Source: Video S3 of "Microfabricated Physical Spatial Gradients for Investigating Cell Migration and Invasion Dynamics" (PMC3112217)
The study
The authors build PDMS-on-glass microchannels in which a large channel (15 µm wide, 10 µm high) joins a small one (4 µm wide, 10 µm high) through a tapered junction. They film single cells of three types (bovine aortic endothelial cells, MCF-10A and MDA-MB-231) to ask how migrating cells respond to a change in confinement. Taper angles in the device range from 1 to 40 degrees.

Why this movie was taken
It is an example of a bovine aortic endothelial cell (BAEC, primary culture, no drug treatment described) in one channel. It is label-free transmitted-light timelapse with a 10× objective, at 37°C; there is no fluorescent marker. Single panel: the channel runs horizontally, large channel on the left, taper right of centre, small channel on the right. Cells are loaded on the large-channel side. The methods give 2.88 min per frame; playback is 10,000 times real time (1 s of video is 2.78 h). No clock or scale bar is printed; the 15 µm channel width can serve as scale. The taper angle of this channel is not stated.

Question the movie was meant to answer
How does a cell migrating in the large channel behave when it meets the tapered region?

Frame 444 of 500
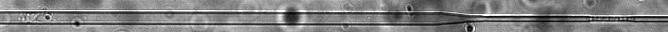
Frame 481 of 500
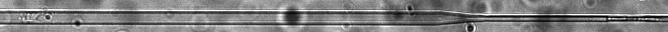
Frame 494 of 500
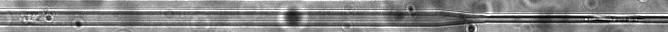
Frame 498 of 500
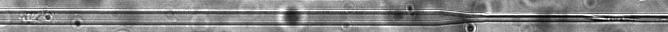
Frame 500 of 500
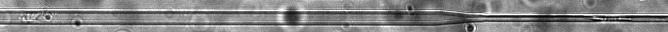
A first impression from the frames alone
Cell reverses inside the straight narrow channel after hours of forward travel, with no visible obstacle. The frames show the cell reaching toward the field edge at 481. Its taper-side end then extends back toward the taper by 494, and the internal granules follow through 500. Front and bulk cytoplasm both move back, so I infer repolarisation rather than recoil of one end. The background asks only about the taper, where this cell did not reverse. Possible causes are fatigue of front adhesion under long confinement, spontaneous polarity switching, or contact with something outside the field: the front was out of view just beforehand, so contact inhibition by an unseen cell from the far side is possible.

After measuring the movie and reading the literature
Endothelial cell turns back inside a narrow channel
About seven hours after squeezing into a 4 µm channel, one blood-vessel lining cell (1 of 1 filmed there) stops and moves its whole body back the way it came for the last 43 minutes of the film; the cause is not shown, but ordinary spontaneous turning is the likeliest.

The cause of this turn could not be tested: the front of the cell was at the field edge, there is no polarity marker, and only 43 minutes follow. What can be said is what one cell does (1 of 1 BAEC filmed in a 4 µm channel).

The movie is captioned as an endothelial cell permeating a taper, and it does. The caption leaves out the end of the film. By about frame 335 the cell is in the 4 µm channel, where it travels, slows and nearly stalls. It advances again from about 465 at roughly 22 µm/h, stops at frame 484, and moves back toward the taper until the film ends, at about 31 µm/h (scale approximate).

The movement is real. Granule tracking gives a return of about 18.5 px in 15 frames, several tracks agree, and static features shift by at most 2 px. The whole cell changes: the old rear dissolves at frame 486 and extends toward the taper while the old front shortens. The granules turn together with the new protrusion, not after it as first reported.

Spontaneous repolarisation is the likeliest reading, at about 60%. The cell had already extended and lost long protrusions before stalling. In Video S2, about 3 of 8 small channels with MDA-MB-231 cells show turns, but only one (row 109) is clean, because the others hold further cells. That shows the geometry permits such turns in another cell type, not why this cell turned. Against generality, 0 of about 6 MCF-10A cells in S1 and 0 of 1 in S5 reversed for long.

'No visible obstacle' holds only inside the field. The front was at its edge until two or three frames before the turn, and a weak unidentified signal returns there in the last four frames. Contact out of view is not excluded. A flow change is poorly tested: particles drift mostly rightward, by eye, with a small leftward step at the end, and automatic tracking failed. Adhesion fatigue is untested.

The source paper does not describe this event but allows for random repolarisations; Figures 2, 3 and 5 do not show it, and Figures 1 and 4 were read by caption only. The nearest paper opened reports spontaneous direction changes of the same cell type on 15 µm lines; another counts cancer cells that enter channels and reverse out. What remains new is the tighter geometry, in one cell. Interest is low.

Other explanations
1. Contact with a cell, debris or channel feature outside the field (about 28%). For: front at the edge until about 483-485; faint edge signal at 497-500. Against: cells are loaded from the other side, and S2 row 109 turns without visible contact. Untested and not excluded.
2. Flow or pressure change, pushing the cell or triggering an upstream turn (about 8%). For: particles drift on average toward the narrow channel, and tightly confined cells are published to reverse upstream. Against: by eye, one particle goes 168 (frame 484), 188 (490), 180 (498), with no sustained leftward sweep, though its last 8 frames do go leftward; automatic tracking failed. Weak test.
3. Recoil or detachment of one end (about 3%). Against: steady motion over 15 frames, with the new end extending ahead of the body.
4. Drift, focus or frame-order artefact (about 1%). Against: static features and registration move at most about 2 px against about 18 px.
5. Fatigue of front adhesion under long confinement: untested; one cell cannot separate it from random switching.

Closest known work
Nearest: PMC9626447 (opened by passages): bovine aortic endothelial cells on 15 µm adhesive lines; 'running' cells with possible spontaneous directional changes, 'undecided' cells that periodically switch polarity. Same cell type and behaviour; differs in open lines, not a 4 x 10 µm channel. What is left as new is only the tighter, walled geometry, in one cell.
PMC11806051 (opened by passages): a counted class of cells that enter microchannels fully, then stop or reverse and leave at the entrance. Same geometry class; MDA-MB-231, electric-field study.
PMC9576788 (opened by passages): reversal in channels after optogenetic RhoA activation. Induced.
PMC11495937 (opened by passages): tightly confined cells reverse upstream under fluid force. Induced.
PMC6412509 (opened by passages): myoblasts; no matching reversal passage found.
PMC8595366 (abstract only): induced reversal of neutrophil-like cells in channels.
PMC7153896 (abstract only): quasi-periodic reversal at ends of short lanes.
PMC3112217: the source.

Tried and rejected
Absolute-difference kymographs were saturated by focus changes and replaced by high-passed ones. Automatic particle tracking locked onto static structure, so particle motion is by eye. Threshold-based end positions in S2 were noisy and single S2 frames hardly show the cell, so the S2 counts rest on smoothed kymographs read by eye. S2 row 7 looked like a brief excursion and row 143 began near the junction; neither is counted as a reversal. The late edge signal was tested against noise and left unresolved.

